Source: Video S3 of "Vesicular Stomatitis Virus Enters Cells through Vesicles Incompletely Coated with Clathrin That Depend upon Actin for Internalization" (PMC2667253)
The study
The authors use live imaging of single vesicular stomatitis virus (VSV) particles, bullet-shaped and about 180 × 70 nm, on cultured BSC-1 cells to ask how the clathrin endocytic machinery deals with this cargo. They compare clathrin-coated pits with and without virus.

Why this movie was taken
It is part of the work on dynamin, a large GTPase needed to separate coated pits from the plasma membrane. The BSC-1 cell transiently expresses low levels of dynamin2-eGFP (green) and tomato-tagged clathrin light chain A1 (red); purified VSV is labelled with Alexa Fluor 647 (blue). No inhibitor is mentioned for this movie. It is a single-panel overlay of the three channels, taken by spinning disc confocal microscopy, with one virion of interest circled. The channels are exposed one after another. The printed clock runs from 00:00:00 to 00:05:16 over 80 frames, about 4 s apart; playback is 10 times real time. No scale is given.

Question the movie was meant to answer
Do the dynamin and clathrin signals change at the position of the circled virus particle, and if so when, relative to each other and to any movement of the particle?

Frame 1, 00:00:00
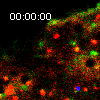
The BSC-1 cell is taking in pieces of its plasma membrane through clathrin-coated pits, the route VSV uses to enter. Normally, adaptors recruit clathrin into a coat that curves the membrane. Dynamin, present at low levels during growth, peaks as the neck narrows and hydrolyses GTP to cut it, and the freed vesicle then sheds its coat, typically within about a minute of initiation. A bullet-shaped virion about 180 nm long is a large cargo for this machinery, so the test is whether clathrin builds up at the particle, whether dynamin follows, and whether the particle moves only afterwards.

At time zero the cell holds clathrin structures in mixed states: some spots carry clathrin alone, others also contain dynamin, and a few dynamin patches have little clathrin. That mix suggests unsynchronised pits, though the large clathrin-rich cluster may be a flat plaque or an internal compartment. Both proteins also line the cell margin, where folded membrane could raise the signal.

One bright virion lies on or in the cell, with only weak clathrin and dynamin at its flank and a separate clathrin spot nearby; a second virus signal is very faint. No particle is circled yet, the enlarged region contains no virus, and one frame cannot distinguish bound from internalised virus.

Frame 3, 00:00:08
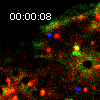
A second virion has reached the cell, settling just inside the dynamin-rich margin by 8 s. A faint virus signal just outside the margin at 4 s may be the same particle drifting in from the medium. It sits beside a clathrin spot without overlapping it, and that spot was there beforehand, so the virus did not trigger this coat. The first virion stays put while its weak flanking clathrin and dynamin fade, so that signal was probably passing background rather than a growing pit.

Virus-free pits keep working. One clathrin spot gains dynamin strongly from 0 to 8 s while keeping its coat, as expected of a pit whose neck is narrowing, although a mobile dynamin patch alongside could contribute. Another, toward the cell interior, loses its modest dynamin by 4 s and much of its clathrin by 8 s, which fits scission and uncoating, but it may simply have left focus.

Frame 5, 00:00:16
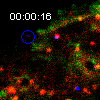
The second virion has not settled, as I suggested at 8 s; it is still moving, and it now meets a clathrin structure that was already there. The clathrin spot stays put while the virus closes the gap over 8 s, touching its edge at 12 s and overlapping it at 16 s. A receptor-bound particle diffusing on the membrane could be captured by a coat in this way, but chance overlap, or stacking at different depths, is equally possible. Without dynamin there, nothing suggests scission. Sequential exposure leaves the exact overlap of a moving particle uncertain.

The circle now marks a third, very faint virus signal just outside the margin, probably a particle arriving from the medium, with no appreciable clathrin or dynamin.

The virus-free, dynamin-rich pit keeps its dynamin to 12 s, then loses much of it by 16 s while some clathrin remains, consistent with neck cutting ahead of uncoating. The first virion stays in place.

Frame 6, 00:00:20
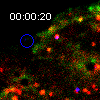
The virion that met a pre-existing clathrin spot now stays with it: the two hold together at 20 s, overlapping slightly more than at 16 s. This favours capture over a passing encounter, though one interval is little evidence and there is still no dynamin peak.

The circled particle remains outside the margin, without appreciable clathrin or dynamin. It has shifted along the cell edge, and the circle has followed, as expected of a particle still diffusing in the medium or loosely tethered.

The virus-free pit that lost dynamin by 16 s has now lost its clathrin spot too. Dynamin falling first and the coat following within about 4 s fits scission then uncoating, although departure from focus is not excluded. A clathrin spot at the margin meanwhile gains dynamin, perhaps another pit nearing scission.

The large clathrin cluster reshapes into an arc within 4 s, making a mobile internal compartment likelier than a flat plaque.

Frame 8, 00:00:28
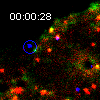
The circled virion is now at the cell edge, but the endocytic machinery has not engaged it. Its signal jumps from faint at 20 s to strong at 24 s as it shifts closer to the margin, more likely from entering focus than from any change in the particle. It moves much less by 28 s, perhaps because it is beginning to bind. No clathrin lies on it, and the nearby dynamin belongs to the margin. A clathrin spot gathers just inside the edge over 8 s, away from the virus.

The captured virion and its clathrin shift slightly together, strengthening the case for capture; dynamin still does not peak.

Along the margin, one virus-free clathrin spot loses its dynamin by 24 s and is gone by 28 s, again consistent with scission then uncoating, while another sharpens and gains dynamin strongly. A third brightens in dynamin for a single frame, a warning against reading brief flicker as scission.

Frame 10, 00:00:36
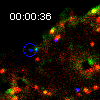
The circled virion is still exploring the cell edge, so the slowing I read at 28 s was not firm binding. It slides along the edge to 32 s, then moves toward the cell by 36 s, closing about a third of its gap to a small dynamin-containing spot at the margin. That spot was there beforehand and barely moves, so the virus did not recruit it, and their apparent contact is only the drawn circle crossing the spot. The virion itself carries no clathrin.

The supposedly captured virion now weakens the case for capture: its clathrin stays nearly in place while the virus slides toward one side, leaving only an edge overlapping. It may be loosely held, or the two may have met by chance.

A virus-free clathrin spot inside the margin fades by 32 s and is gone by 36 s, fitting uncoating or loss of focus. The bright marginal pit keeps its dynamin, so scission is not evident there.

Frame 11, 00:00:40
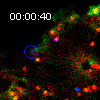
The cell is still not building a coat at the circled virion, which stays just outside the margin without clathrin. It moves only slightly over these 4 s, less than in the step before, so it may be loosely tethered. The small dynamin spot beside it blurs into the faint marginal haze, which argues that this was passing membrane signal rather than a pit forming for the virus.

A virus-free clathrin spot just inside the edge, nearly dynamin-free at 36 s, now contains dynamin without moving, as expected if its neck is narrowing. The bright marginal pit near the other virion does the reverse, losing much of its dynamin while keeping clathrin, perhaps just after scission. A clathrin spot farther along the edge disappears, by uncoating or leaving focus.

The other virion overlaps its clathrin broadly again as the clathrin becomes more compact and shifts over the virus. This partly restores the case for capture, but dynamin still does not peak there.

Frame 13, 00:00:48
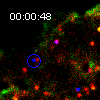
The circled virion has closed in on a coat the cell made without it, and that coat seems to be finishing its own cycle. The virion slides along and inward from the edge in two steps while the clathrin spot stays nearly still, so by 48 s they lie side by side. The spot's dynamin, present at 40 s, is largely gone by 44 s, and its clathrin is weaker by 48 s. That order suits neck cutting followed by uncoating, so this clathrin is probably not virus-induced, though a focus change could contribute.

The bright virus-free pit near the other virion extends the same pattern: after losing dynamin by 40 s, its clathrin dims at 44 s and is gone at 48 s. An interior clathrin spot meanwhile gains dynamin steadily.

The other virion and its clathrin now overlap almost fully and shift together away from the margin by 48 s, supporting capture; without a dynamin peak, this small movement is not evidence of scission.

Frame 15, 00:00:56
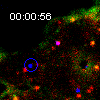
The circled virion leaves one clathrin coat behind and explores toward another, so the cell still has not committed machinery to it. The neighbouring clathrin spot, already dynamin-poor and fading, is gone by 52 s, completing the sequence expected of scission then uncoating. The virion does not disappear with it, which argues against uptake in that coat. Over two steps it roughly halves its distance to a second, nearly stationary clathrin spot that was already there. Neither clathrin nor dynamin builds up on the virus itself, and its sharper signal at 56 s may only reflect better focus or slower motion.

The other virion and its clathrin continue inward together with almost complete overlap, as clathrin brightens by 56 s. This strengthens the case for capture in a growing coat; without dynamin, the slow movement could still be drift along the membrane.

An interior virus-free pit gains dynamin at 52 s and loses part of it by 56 s while keeping clathrin, possibly a scission peak but perhaps flicker.

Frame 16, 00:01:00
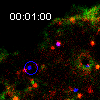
The circled virion is still searching the surface: it closes a little more of its gap to the pre-existing clathrin spot but does not yet overlap it. Its step is short and no clathrin or dynamin gathers on it, so it is probably diffusing while loosely bound rather than held in a pit. The spot stays nearly still and looks no stronger, so the virus is not visibly stimulating that coat.

Deeper in the cell, a clathrin structure shifts by about its own width, and a compact dynamin signal appears beside it rather than on it. This could be a mobile endosomal structure, or one object split by sequential exposures; one frame cannot make it a scission event. A virus-free spot near another virion gains some dynamin in place, as a maturing pit would.

The captured virion keeps most of its overlap with clathrin but sits slightly off-centre, still without dynamin, so its coat shows no sign of scission.

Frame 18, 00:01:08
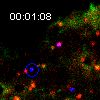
The circled virion touches a clathrin spot but is not retained. It meets the edge of this nearly stationary coat at 64 s, then slides away toward the cell by 68 s, leaving the clathrin behind. This argues against firm capture and suits a particle still diffusing on the surface. At 68 s a trace of clathrin signal overlies the virion itself for the first time. It could be the start of a new coat, but it is weak and present in one frame only, with no clear dynamin.

The virion held with clathrin returns to nearly full overlap, still without a dynamin peak, so its coat appears not to have reached scission. An interior virus-free pit moves on: it loses dynamin by 64 s and much of its clathrin by 68 s, as expected of neck cutting before uncoating, though defocus is possible. The compact dynamin signal beside the deeper clathrin structure is gone at 64 s, so it was probably transient or mobile.

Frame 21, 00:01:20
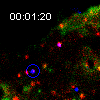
The circled virion has stopped exploring: from 72 to 80 s it stays nearly still, and its small net shift matches that of the clathrin spot it touched earlier, so it is probably moving with the cell. Firmer binding could explain this. The clathrin trace on it fades at 72 s, returns weakly at 76 s and is clearer on one side at 80 s. This may be a coat starting beneath the particle while the older spot remains separate, but it is still close to flicker, and dynamin is absent.

The captured virion keeps its clathrin, now slightly off-centre, without a dynamin peak. Beside it, a virus-free pit gains dynamin at 72 s, loses it by 76 s with clathrin remaining, and is gone by 80 s, fitting scission then uncoating. The first virion has a clathrin spot sharpening beside it, not on it. A new clathrin spot strengthens near the edge by 80 s, probably a young pit.

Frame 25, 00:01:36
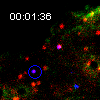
The cell now seems to be building a clathrin coat at the circled virion itself. The virus barely moves, and the clathrin on it, uneven and weak at 84 s, is present in every frame and covers the particle more fully by 92 to 96 s. This strengthens the case for a new coat over flicker. The older spot beside it fades instead of merging, so it probably did not supply this clathrin whole. No dynamin rise is visible, as expected of an early pit.

The captured virion keeps its clathrin without a dynamin peak; its small inward shift is shared by nearby clathrin spots, so the cell surface is probably moving, and its earlier inward drift need not mean uptake.

Near the circled virion, a virus-free pit holds dynamin until 88 s, then loses most of it while dimmer clathrin remains, possibly after scission. A marginal spot also loses dynamin but keeps its coat; because the dynamin-rich edge withdraws around it, this is weak evidence of scission.

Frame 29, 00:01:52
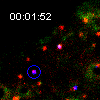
The circled virion's clathrin coat is growing: the clathrin on it rises from 100 to 112 s, to roughly one and a half times its level at 96 to 100 s, while virus and clathrin stay together, almost stationary and with no clear dynamin. The hazy clathrin signal around it is fading over the same time, so a change of focus or exposure does not explain the rise. The fading pit beside it is gone by 100 s, completing its dynamin-then-clathrin loss.

The captured virion gives the first sign of late-stage machinery. Its clathrin stays strong, and at 112 s dynamin signal appears over the overlap while the particle holds its place. That would fit dynamin gathering at a narrowing neck, but it is a single frame and must persist.

The first virion gains clathrin at its flank by 112 s, perhaps the nearby spot reaching it. Deeper in, weak virus signal strengthens at the rim of a dark, clathrin-lined space, possibly a vacuole or endosome. A virus-free interior pit gains dynamin by 100 to 104 s, then loses its clathrin spot by 108 s, fitting scission and uncoating.

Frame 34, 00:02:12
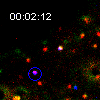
The captured virion's coat has probably reached a late stage: the dynamin signal first seen at 112 s roughly doubles and persists through 132 s, so it was not flicker. Dynamin looks slightly displaced from the virus, but virus-free pits show much the same small displacement between dynamin and clathrin, so it probably reflects imperfect alignment of the channels and does not place the neck. The particle drifts only slightly and keeps its coat, so scission is not evident.

The circled virion stays nearly still and its clathrin continues to strengthen until about 124 to 128 s, supporting a coat growing on it, still without clear dynamin.

Virus-free pits cycle faster. One near the margin gains dynamin from 120 s, peaks at 128 s and loses much of it by 132 s with clathrin remaining, as expected just after neck cutting; a deeper neighbour does the same. A clathrin spot beside the circled virion has almost gone.

The first virion separates from the clathrin that reached its flank at 112 s, so that contact was not stable capture.

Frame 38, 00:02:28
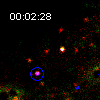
The circled virion's coat strengthens again and starts to draw in dynamin. After a slight dip by 136 s, clathrin rises by roughly half by 148 s and covers the particle more evenly. Dynamin, barely detectable until 140 s, appears within the overlap at 144 and 148 s, the first clear hint there, though it is still weak and needs to persist. The virion's small sideways shift is largely shared by the other virions and nearby pits, so the cell surface is probably moving; this is not scission.

The captured virion retains strong clathrin and dynamin, now together for about 36 s, much longer than dynamin stayed on most virus-free pits so far. A prolonged late stage would suit a cargo too long for an ordinary pit to close around. Scission is still not evident.

Virus-free pits finish sooner: an interior one brightens in dynamin at 136 s and breaks up by 144 s, while another loses dynamin and most of its clathrin by 140 s, consistent with scission and uncoating. A clathrin spot at the margin strengthens without clear dynamin, probably a young pit.

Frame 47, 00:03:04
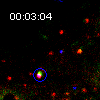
The circled virion's pit has moved into its late stage: the dynamin first seen at 144 to 148 s persists and climbs almost without interruption, clear by 160 to 168 s and at its highest by 180 to 184 s, while clathrin stays strong. The virus holds still until 180 s. At 184 s virus and clathrin have shifted by under half the particle's width, the largest step since the coat formed, while dynamin still lies where they were. Dynamin might be left at the neck, but a particle starting to move between successive exposures would look the same. Scission is not yet evident.

The captured virion has probably been taken up: dynamin is strong on it at 164 s and gone by 168 s, after nearly a minute there; clathrin weakens through 176 s and is almost lost by 180 s, leaving the virus alone. As its last clathrin goes, the virion moves by nearly its own width against the neighbouring pits, between 176 and 184 s. That fits neck cutting, uncoating, then release of a small vesicle, though a failed pit that let go of a surface virion is not excluded.

A virus-free pit nearby loses its slight dynamin by 160 s and its clathrin by 168 s, while another gains dynamin.

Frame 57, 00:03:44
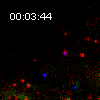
The cell has probably pinched off the coated pit holding the circled virion, and the particle moves as this happens. By 188 s virus, clathrin and most of the dynamin have jumped together, and by 192 s they sit about one particle width from where the virus rested until 180 s. Neighbouring pits hardly move, and the jump is more than twice any step the virion made while its coat was growing. Dynamin, still maximal at 188 s, is about half by 192 s and nearly gone by 196 s. Clathrin fades about 4 s behind it, is a trace by 200 to 204 s and has gone by 212 s. Displacement of the whole coated pit at the dynamin peak, then dynamin loss, then uncoating, fits internalisation, although movement within one focal plane does not show depth. The bare virion slips partway back at 200 s, then moves by about its own width from 216 to 224 s while its neighbours stay put, as a freed vesicle could.

The virion nearer the margin has weak clathrin at its flank from 192 s, well below its earlier level: a neighbouring pit or a second coat, so its uptake remains only probable.

Two virus-free pits gain slight dynamin at 196 s and vanish by 212 s. A brighter one peaks in dynamin at 188 s and loses it by 196 s; its clathrin halves but recovers, so scission is unclear.

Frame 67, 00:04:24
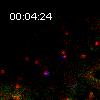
The cell does not carry the circled virion far after uncoating. Its circle has gone, but the particle can be followed from frame to frame without ambiguity, because the other virions stay far away: it is the shallower of the two that were bare at 224 s. After the jump that ended by 224 s it advances only slowly, by a fraction of its width. Clathrin reappears beside it, weakly at 244 s and clearly by 264 s, but centred towards one side of the particle and without clear dynamin. That favours a new neighbouring pit over a new coat on the virus, so it does not show that the virion is still at the surface.

The deeper virion stays nearly in place and is now faint. All three virions have been losing signal gradually, so dye bleaching explains this better than departure inward.

The virion nearer the margin has one clathrin spot on it and, from about 228 s, another beside it, probably two neighbouring coats, without a dynamin peak, so overlap overstates capture.

A virus-free pit loses its slight dynamin by 232 s and its clathrin by 244 s, fitting scission then uncoating. Two faint spots persist from 244 s, probably young pits.

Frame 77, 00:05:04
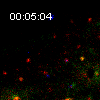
The clathrin beside the circled virion behaves like a small neighbouring pit and not like a coat on the virus. It lies to one side of the particle throughout, carries a trace of dynamin from 276 to 288 s and loses it by 292 s, stands clear of the virion at 296 s, and has faded by 304 s. The virus neither gains a coat of its own nor follows this one, and it remains close to where it was at 264 s, so transport of a freed vesicle is still not seen. The deeper virion is now close to the limit of detection, with weak dynamin beside it at 304 s, so little can be said about its depth.

The virion nearer the margin loses the adjacent clathrin spot by 276 s but keeps variable clathrin of its own. By 296 s it has stepped inward by less than its own width together with that clathrin, more than its neighbours moved; with only trace dynamin, this is not evidence of scission.

A virus-free pit gains dynamin from 272 s, but the signal rises and falls more than once, with high points at 284 s and again at 300 to 304 s, while clathrin remains. Such flickering shows that a fall in dynamin does not by itself mark scission. Of the two young pits, one strengthens while the other loses a slight dynamin contribution and then its clathrin by 304 s, fitting scission and uncoating.

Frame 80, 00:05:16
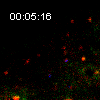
The circled virion ends the movie bare and only about one and a half particle widths from where its coat grew, allowing for the slow drift of the cell surface. The neighbouring clathrin is gone, and the virus remains nearly in place from 304 s, so any vesicle that was freed has not been carried far. The deeper virion is barely detectable and loses the dynamin beside it, so that contact was transient.

The virion nearer the margin keeps clathrin without a dynamin peak, so scission is not evident. The virus-free, dynamin-rich pit loses about half of its dynamin by 308 s but keeps strong clathrin to 316 s. Its dynamin has fallen and recovered before, so this is more likely flicker than neck cutting. Another pit, with slight dynamin at 304 s, shrinks by 312 s and vanishes by 316 s, fitting uncoating or lost focus.

For the circled virion the whole sequence stands: clathrin built up on an almost still particle, dynamin rose over about 40 s, virus and coat jumped together at the dynamin peak, dynamin fell, and clathrin followed. This probably reflects scission and uptake; long-range transport is not shown.

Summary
The BSC-1 cell takes in membrane through clathrin-coated pits. Normally, clathrin builds the coat, dynamin cuts the neck, and uncoating follows. Many virus-free pits showed a matching order: dynamin rose and fell, then clathrin disappeared, often within about 12 s of the dynamin peak. A few flickered in dynamin without losing their coats.

The circled virion reached the cell edge by about 24 s, touched an existing coat at 64 s without being held, and became nearly stationary from 72 s. Clathrin appeared on it weakly at 68 s, persisted from 76 to 84 s and then grew, while the signal around it faded, so this was a new coat and not a change of focus. Dynamin appeared at 144 s and rose to a maximum at 180 to 188 s. Virus and coat then jumped together, dynamin was almost gone by 196 s, and clathrin by 212 s, leaving the virus bare.

Another virion met an existing clathrin spot at 12 to 16 s, carried dynamin from 112 to 164 s, lost clathrin by about 180 s and shifted as it did so; weak clathrin lay at or on it later. A third never stably acquired a coat.

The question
Yes, both signals change at the circled virion. Clathrin comes first (trace at 68 s, persistent by 84 s) while the particle is almost still. Dynamin follows, from 144 s, peaking at 180 to 188 s. The particle moves at the dynamin peak: between 180 and 192 s virus and clathrin shift together by about one particle width, more than twice any step made during coat growth, while neighbouring pits barely move. Dynamin falls next, by 196 s; clathrin trails it by about 4 s, is a trace by 200 to 204 s and gone by 212 s. A second shift of about one width follows at 216 to 224 s.

This order fits scission, internalisation and uncoating. The particle can be followed after its circle disappears, but it ends only about one and a half widths from where it was coated. One focal plane shows no depth, so uptake is probable and onward transport is not shown. Clathrin that appears beside it from 244 s is probably a neighbouring pit.

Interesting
1. Virus-containing pits held dynamin for a long time. On both virions dynamin lasted about 50 s, against roughly 4 to 20 s on most virus-free pits that could be followed, though one late virus-free pit flickered for about 40 s. In other work VSV pits are only partly coated, live for about 2 min, need actin and gather more dynamin than ordinary pits (PMC2947997). Long cargo may keep the neck open until actin helps to close it. Confidence is moderate, with two virions. Short and full-length particles imaged in the same dynamin-labelled cell would test it.

2. Movement may begin before dynamin leaves. The circled virion, its coat and most of its dynamin jumped together, with a trace of dynamin briefly at the old position. The pit could be pushed inward before the neck is cut, or scission could fall between two frames. Small dynamin offsets alone say little, because virus-free pits show them too and the channels are exposed in turn. Confidence is low to moderate. Faster, simultaneous imaging of the channels, with a pH-sensitive label on the virus and brief external acid pulses, would time scission against movement.

3. Virus may gain clathrin in two ways: joining an existing coat (12 to 16 s) or having one form beneath it (from 68 s), although the circled virion slid off a coat at 64 s. Young coats may accept cargo more readily than older ones. Confidence is low, with one example each. Many tracked virions, scored by coat age at contact against randomised positions, would test it.

